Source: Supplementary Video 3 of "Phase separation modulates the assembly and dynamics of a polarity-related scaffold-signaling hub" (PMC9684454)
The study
The authors purify the cytoplasmic part of PodJ, a scaffold protein of the new (swarmer) cell pole, study the droplets it forms in vitro, and test how other polarity proteins affect it. One is SpmX, a scaffold protein of the old (stalked) cell pole.

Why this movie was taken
To watch YFP-PodJ_N droplets when SpmX is added. There are no cells: these are purified proteins on a glass-bottom dish, imaged by confocal microscopy at about 25 °C. By the methods, droplets of YFP-PodJ_N (5 µM) form for about 15 min, then a drop of SpmX(∆TM)-mCherry (SpmX without its transmembrane part) is placed at the sample's edge so the two solutions touch during imaging. The SpmX concentration is given as 5 µM in the text and 2.5 µM in the figure legend. Left panel: YFP-PodJ_N (green). Middle: SpmX(∆TM)-mCherry (magenta). Right: merge. Scale bar 10 µm. No clock is printed; frame interval and total duration are not stated.

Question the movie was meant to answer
Where does SpmX go relative to the PodJ droplets, and what, if anything, changes in the droplets' shape, movement or number?

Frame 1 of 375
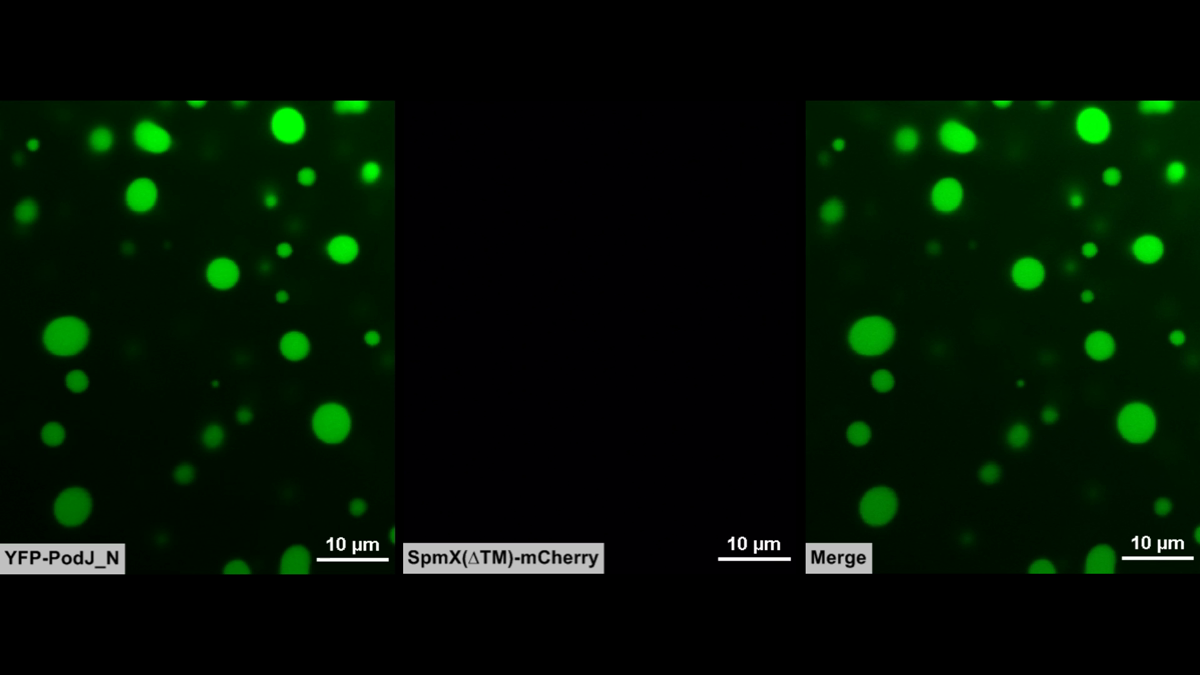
Purified YFP-PodJ_N has separated into a protein-rich droplet phase within a dilute solution, and SpmX has not yet measurably reached it. In Caulobacter, PodJ is a scaffold that gathers signalling proteins at the new, swarmer pole, while SpmX organises the old, stalked pole and recruits the kinase DivJ there. As a swarmer cell becomes stalked, PodJ is lost from that pole and SpmX accumulates. Here, with no membrane, protease or other cell components, the experiment asks whether SpmX acts on PodJ assemblies directly: by coating them, entering them, dissolving them or altering their material state.

PodJ_N condenses through many weak contacts between its own molecules, probably involving its coiled coils and disordered region. The droplets are mostly round, from about 1 to 6 µm across, with smooth edges and fairly even interiors, as expected when surface tension shapes a liquid. A few are oval, perhaps partners still merging, but one frame cannot show fusion. Faint PodJ_N signal between droplets is consistent with a dilute pool, and the blurred droplets probably lie outside the focal plane. SpmX(∆TM)-mCherry shows no detectable signal in droplets or solution, so this is the baseline before contact.

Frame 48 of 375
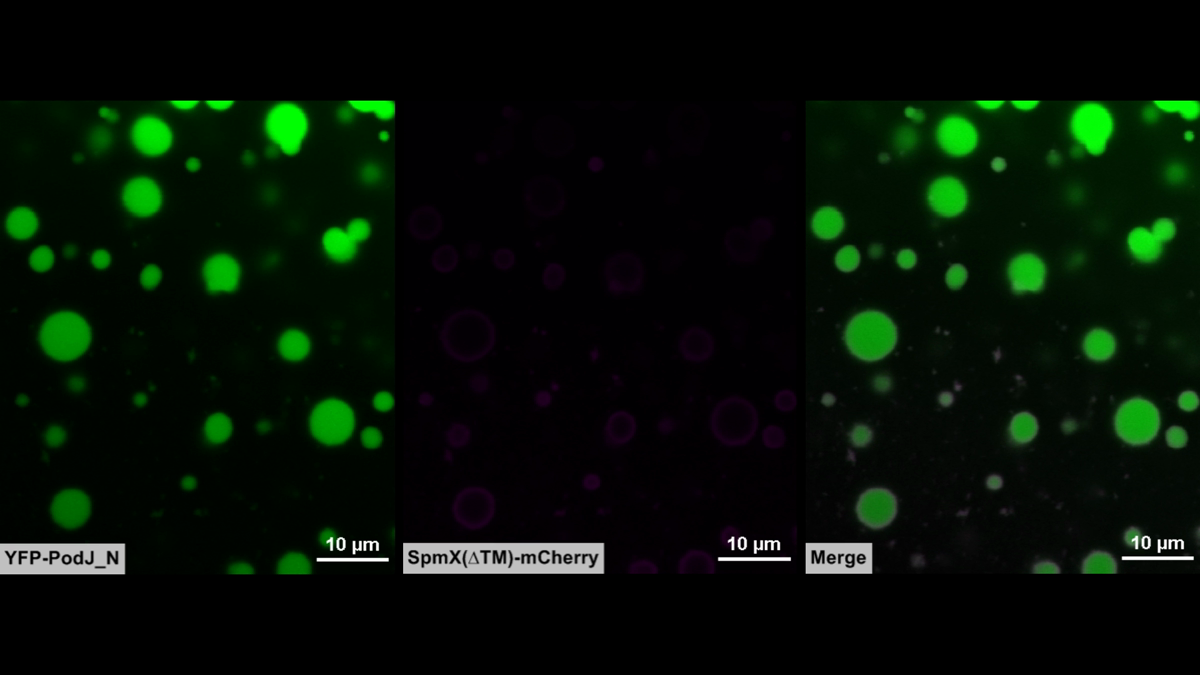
SpmX has now swept across the field and is binding the surfaces of PodJ_N droplets. Very faint SpmX rims appear by about frame 12 on droplets at one side and reach those at the opposite side by about frame 36, as expected if SpmX spreads in from the contact edge. In larger droplets the rim is several times brighter than the centre, so SpmX recognises condensed PodJ_N directly but has not mixed through it. It may be caught by dense binding sites at the interface, or simply enter slowly.

Before the coat builds up, PodJ_N behaves as a liquid: oval droplets become rounder, the largest within about 12 frames, and two neighbours touch and probably merge. Droplet sections also widen together by about 15-20%, so this is probably a shift of focal plane rather than growth. From about frame 34, small droplets, some with brighter SpmX than their hosts, dock on larger ones and still show lumpy, snowman-like outlines. An SpmX coat might slow fusion, but these contacts are too recent to tell.

Between droplets, the dilute PodJ_N signal falls, most strongly on the SpmX side, and tiny specks carrying both proteins appear. SpmX may be gathering free PodJ_N into small co-assemblies, although dilution could also lower the background. The large droplets are not dissolving.

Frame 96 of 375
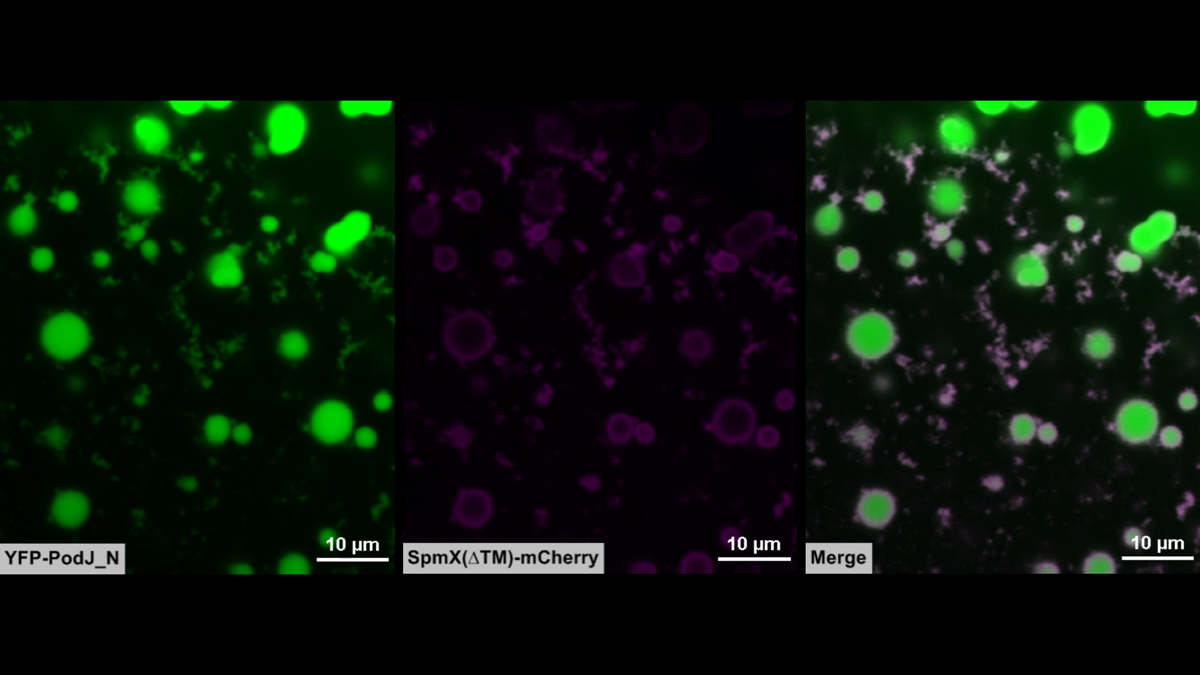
SpmX is now driving PodJ_N outside the droplets into a second kind of assembly. The specks grow and join into branched clusters carrying both proteins, mostly after about frame 72. A liquid would round up, so their ragged shape suggests crosslinked, gel-like particles that stick on contact. They probably draw on the dilute PodJ_N pool, perhaps with small droplets too, although PodJ_N signal between clusters starts to creep up again, so that pool is not simply emptied.

SpmX rims more than double in brightness, while large interiors stay SpmX-poor. Clusters attach to some surfaces, making outlines rougher. The large droplets persist, but their sections narrow by about 9% as the PodJ_N signal inside them rises by about a quarter. A focal plane moving toward the droplet tops, or slight compaction, could do this; neither requires that they lose PodJ_N.

Fusion looks impaired but not abolished. One pair fills its neck yet stays nearly twice as long as wide, and another droplet stays lobed throughout. A coated group that drifted in compacted, then lodged beside the elongated pair without merging. This strengthens the idea that a cohesive SpmX–PodJ_N shell resists coalescence, although lower surface tension or a stiffer interior could also slow rounding.

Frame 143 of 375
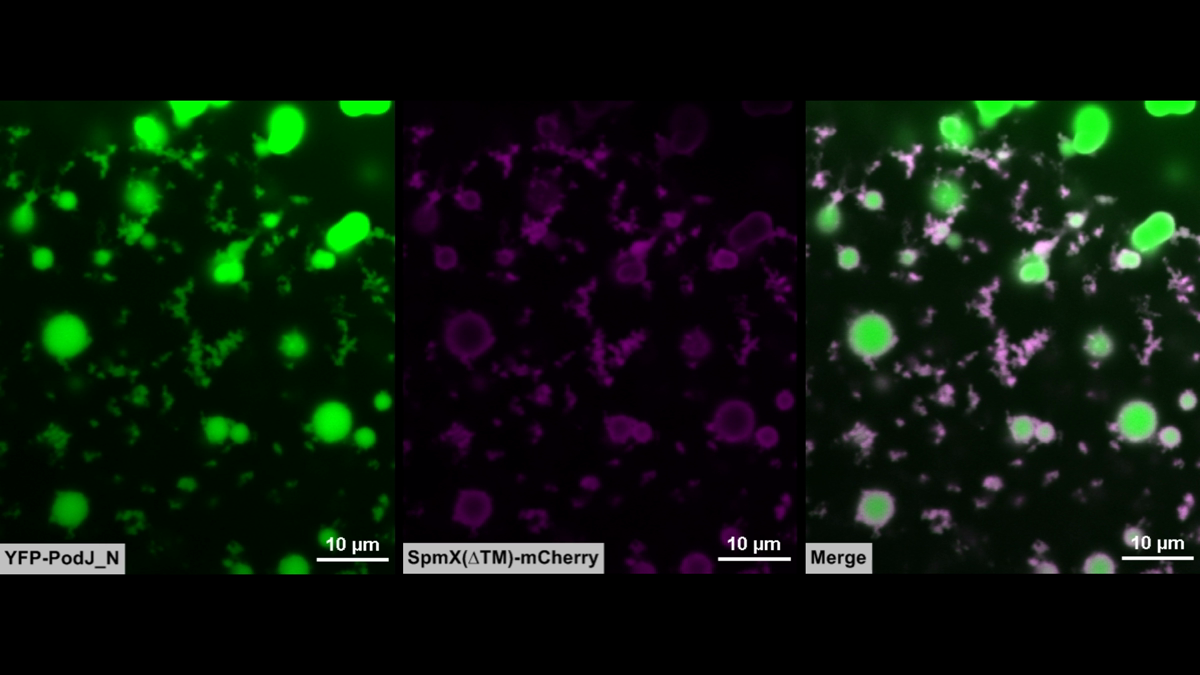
SpmX and PodJ_N are now building up a mostly stationary network rather than forming many new particles. Separate clusters become fewer as they join, keep their positions and branched outlines, and brighten in both proteins, so they are probably recruiting more protein without relaxing as a liquid would. A PodJ_N haze is strongest around the upper large droplets, where rims are faint and clusters sparse. SpmX may be depleting the dilute pool elsewhere, but the haze now brightens on both sides of the cluster zone, so out-of-focus glow or rising free PodJ_N may contribute.

Clusters also decorate and link droplets: a strand from the lobed droplet's attached cluster now reaches a small neighbour. A mid-sized droplet looks spiky, with SpmX patches spread across its narrowing face while its PodJ_N core keeps its brightness. That is what a section grazing the top of an SpmX-coated droplet would show, and the largest droplets narrow too, so the focal plane has probably risen. Loss of PodJ_N from the core is not shown; some compaction is possible. The largest droplets persist with SpmX-poor centres.

The elongated pair has only slightly rounded, and touching neighbours remain separate. This strengthens the case for arrested coalescence, without distinguishing a stiff shell from a stiffened interior.

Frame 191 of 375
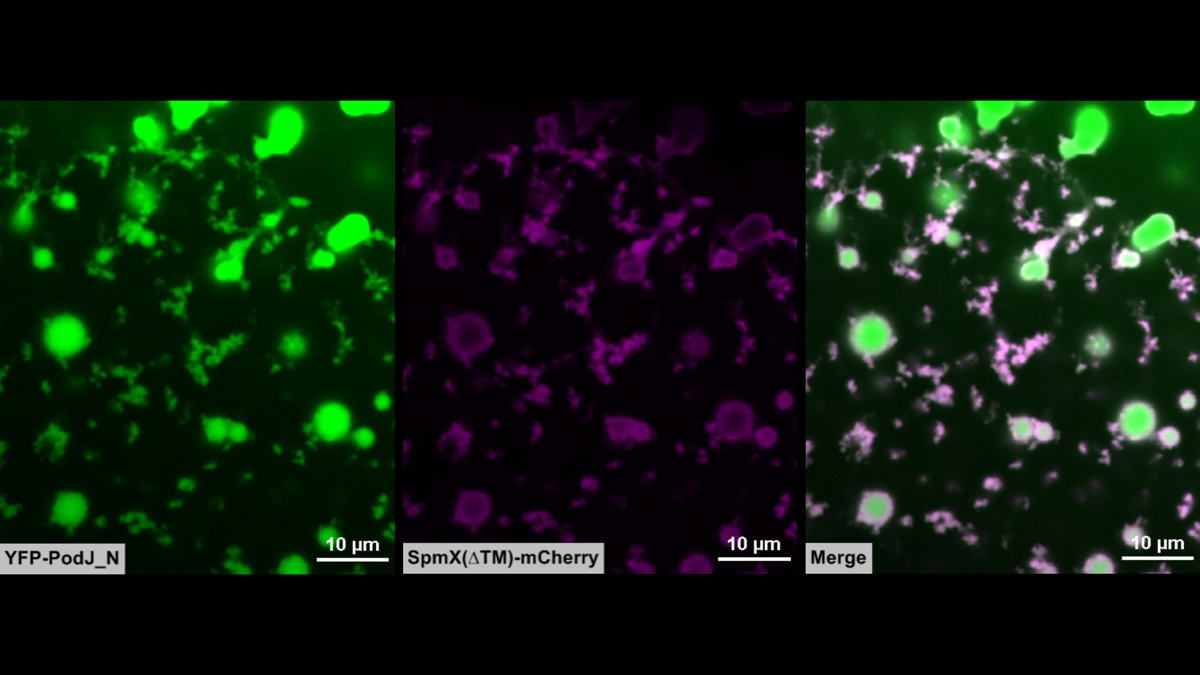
SpmX and PodJ_N have entered a slow phase, in which existing assemblies thicken in place and few new ones form. The clearest growth is along the edge of the cluster zone facing the upper large droplets. There, faint specks and strands fill in to form an arc of clusters carrying both proteins, and the PodJ_N haze is somewhat higher beyond it. Two solutions diffusing toward each other could produce such an arc if the proteins co-assemble on meeting. The haze is weak support, because PodJ_N background rises by about half on both sides and grades across the whole field. More free PodJ_N, glow from outside the focal plane or a higher detected signal could all raise it.

The spiky mid-sized droplet keeps SpmX patches across its face and a PodJ_N core of nearly steady brightness, while its section, like those of the larger droplets, narrows slightly further. A focal plane still near the droplet tops explains this better than conversion of that one droplet. The centres of larger droplets remain SpmX-poorer than their rims, though part of the SpmX seen there may come from coat above or below the section.

The elongated pair, lobed droplet and touching neighbours barely relax, and branched clusters hold their shapes. Such persistence favours arrested, solid-like contacts over merely slow fusion, but does not show whether the droplet interiors have stiffened.

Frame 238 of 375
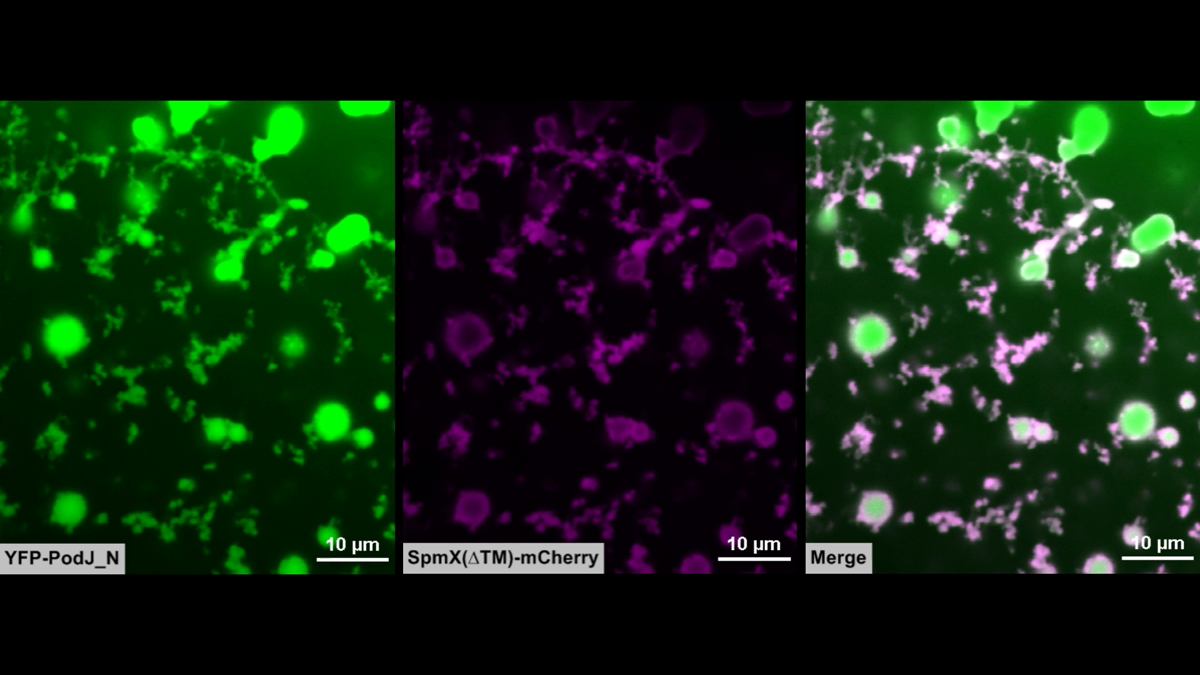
SpmX and PodJ_N are closing a seam of co-assembly along the edge of the cluster zone. The arc below the upper large droplets, previously faint specks with gaps, fills in gradually until a nearly continuous beaded strand runs to the lobed droplet's attached cluster and also touches the budded large droplet. Both proteins brighten along it. Capture where SpmX meets PodJ_N diffusing from beyond the arc could build this seam. It is not the only growth, however: deep on the SpmX side, near the far edge, scattered particles also fill in to a branched chain, and cluster area rises there by a similar proportion. PodJ_N is therefore still available inside the SpmX-rich region.

The PodJ_N background rises by about two-thirds everywhere, with only a modest step at the arc. The haze is therefore not good evidence that the seam is consuming PodJ_N; free PodJ_N may be increasing across the field, or light from another depth may be reaching this plane.

The elongated pair, lobed droplet and large droplet's bud keep their shapes, extending the evidence for arrested relaxation. Droplet sections, including the spiky one, stop narrowing, so any compaction or focal change has paused.

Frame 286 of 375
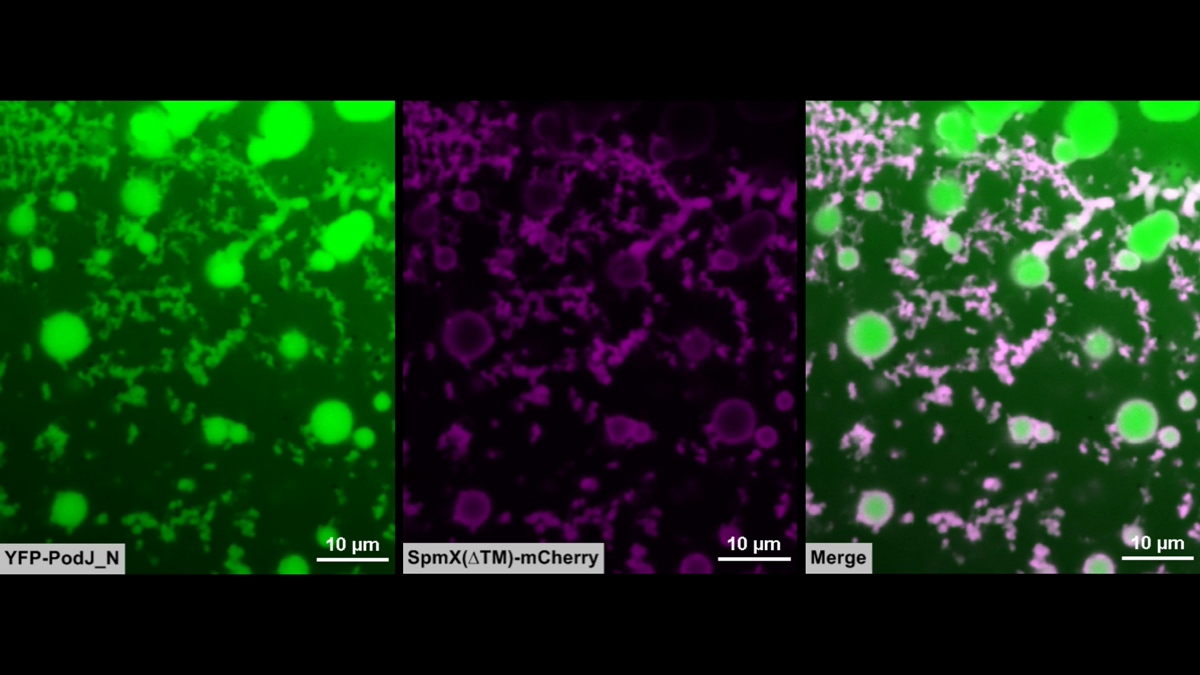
SpmX and PodJ_N assemblies now appear in new places, partly because a different depth of the sample is probably being seen. Beyond the elongated pair, where there was only haze, particles carrying both proteins emerge from about frame 246 and become thick branches by the end. The meshwork at the far end of the arc also fills in, and fine strands appear between older clusters. Some may be new growth on the PodJ_N-rich side, and some may be existing assemblies coming into focus.

Droplet sections widen together over the same frames, by roughly 10-20%, regaining much of the width they had lost. In the largest, PodJ_N and SpmX signals at the centre fall as the section widens, while the spiky droplet loses the patches from its face and shows a round PodJ_N core inside an SpmX rim. This fits a focal plane moving back from the SpmX-coated tops toward fuller sections, which makes earlier conversion of that droplet unlikely. Swelling is possible but would have to reverse the earlier narrowing in all droplets at once. The cleaner centres strengthen the view that SpmX coats large droplets without filling them.

The lobed droplet looks rounder in this section, so its earlier outline is weak evidence for arrested fusion. The elongated pair still has not rounded, and the branched clusters keep their shapes. PodJ_N background keeps rising across the field.

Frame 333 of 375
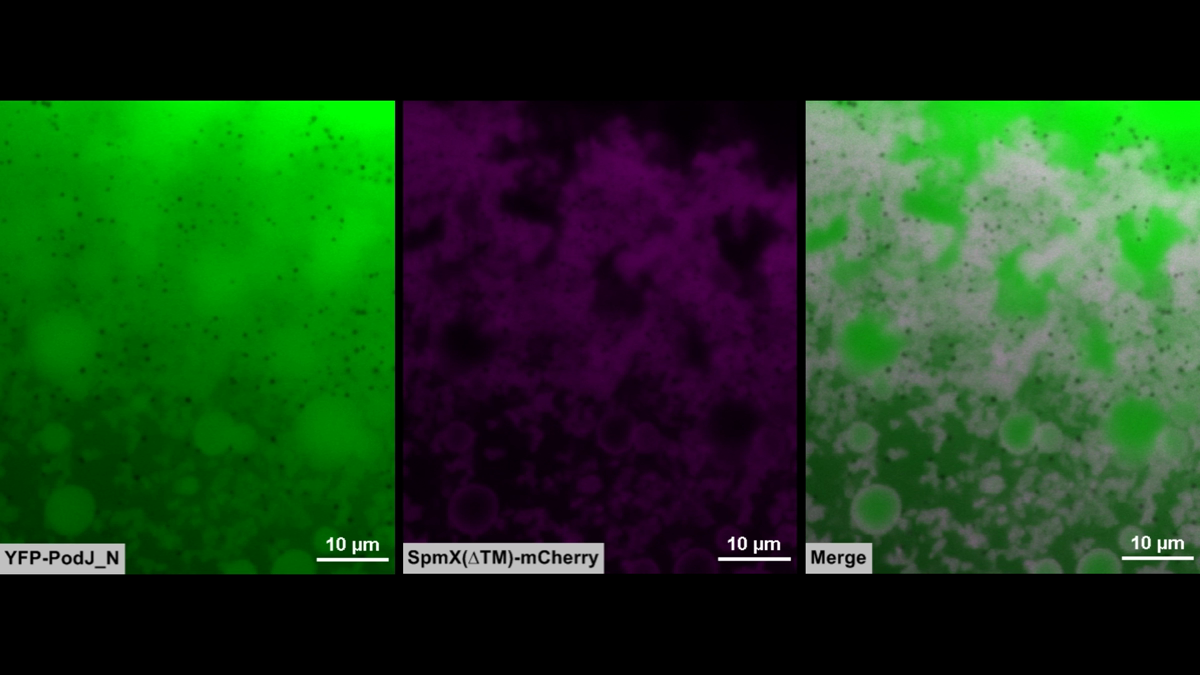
SpmX and PodJ_N probably have not changed as much as they appear to. Both proteins blur together from the PodJ_N-rich side across the field, while droplets and clusters keep their arrangement apart from a shared sideways drift of under about 1 µm. Pinpoint spots lacking PodJ_N sharpen as the droplets fade. This suggests that the focal plane is moving, slightly tilted, toward the glass, rather than that droplets are dissolving. Before they blur, large sections widen to about 8 µm and their PodJ_N dims, so some spreading, swelling or PodJ_N release cannot be excluded.

The finer meshwork appearing between droplets around frames 302-317 may be co-assemblies lying below the droplets' middles, nearer the glass. In these sections droplet centres are at their poorest in SpmX, about a quarter of the rim signal, while farther-side droplets keep sharp SpmX rims. As the view blurs, SpmX fills the spaces between large droplets and leaves gaps at their positions. SpmX therefore remains largely excluded from PodJ_N-rich interiors even after long contact.

Near frames 296-302, in a section about as wide as when they first docked, the elongated pair still shows two lobes and a waist. This is the best sign that its fusion stalled; afterwards its blurred outline no longer tests this.

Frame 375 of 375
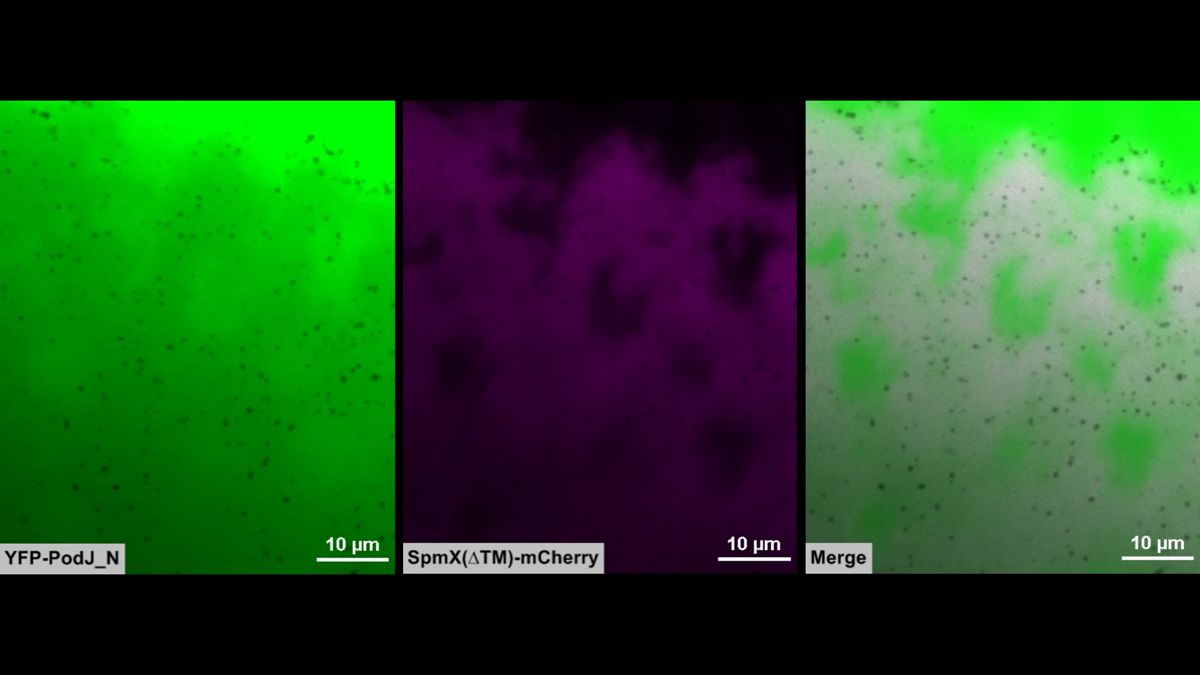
SpmX and PodJ_N show no clear new reaction here; the final view probably lies in a protein layer at the glass. The last sharp droplets, SpmX rims and meshwork on the farther side blur out by about frame 354, completing the tilted focus change. Pinpoint gaps lacking both proteins stand out across the field, as expected of holes in an adsorbed film, though particles that exclude protein are possible. Droplet loss therefore cannot be read as dissolution.

SpmX keeps the same jagged front and the same gaps, which lie at the positions of the large droplets and remain slightly PodJ_N-rich. Front, gaps and pinpoint holes all drift the same way, by about 2 µm over the interval, away from the PodJ_N-rich side. This is probably movement of the sample rather than retreat of SpmX, and SpmX neither visibly advances nor fills the gaps. The gaps may be shadows of droplets above, or footprints where droplets touching the glass kept SpmX out. Both signals still rise, as expected when focus settles into a film, though further adsorption is possible.

The firmest evidence remains earlier: SpmX coats condensed PodJ_N, largely stays out of big droplets, and builds branched co-assemblies. Slowed fusion is plausible; dissolution is not shown.

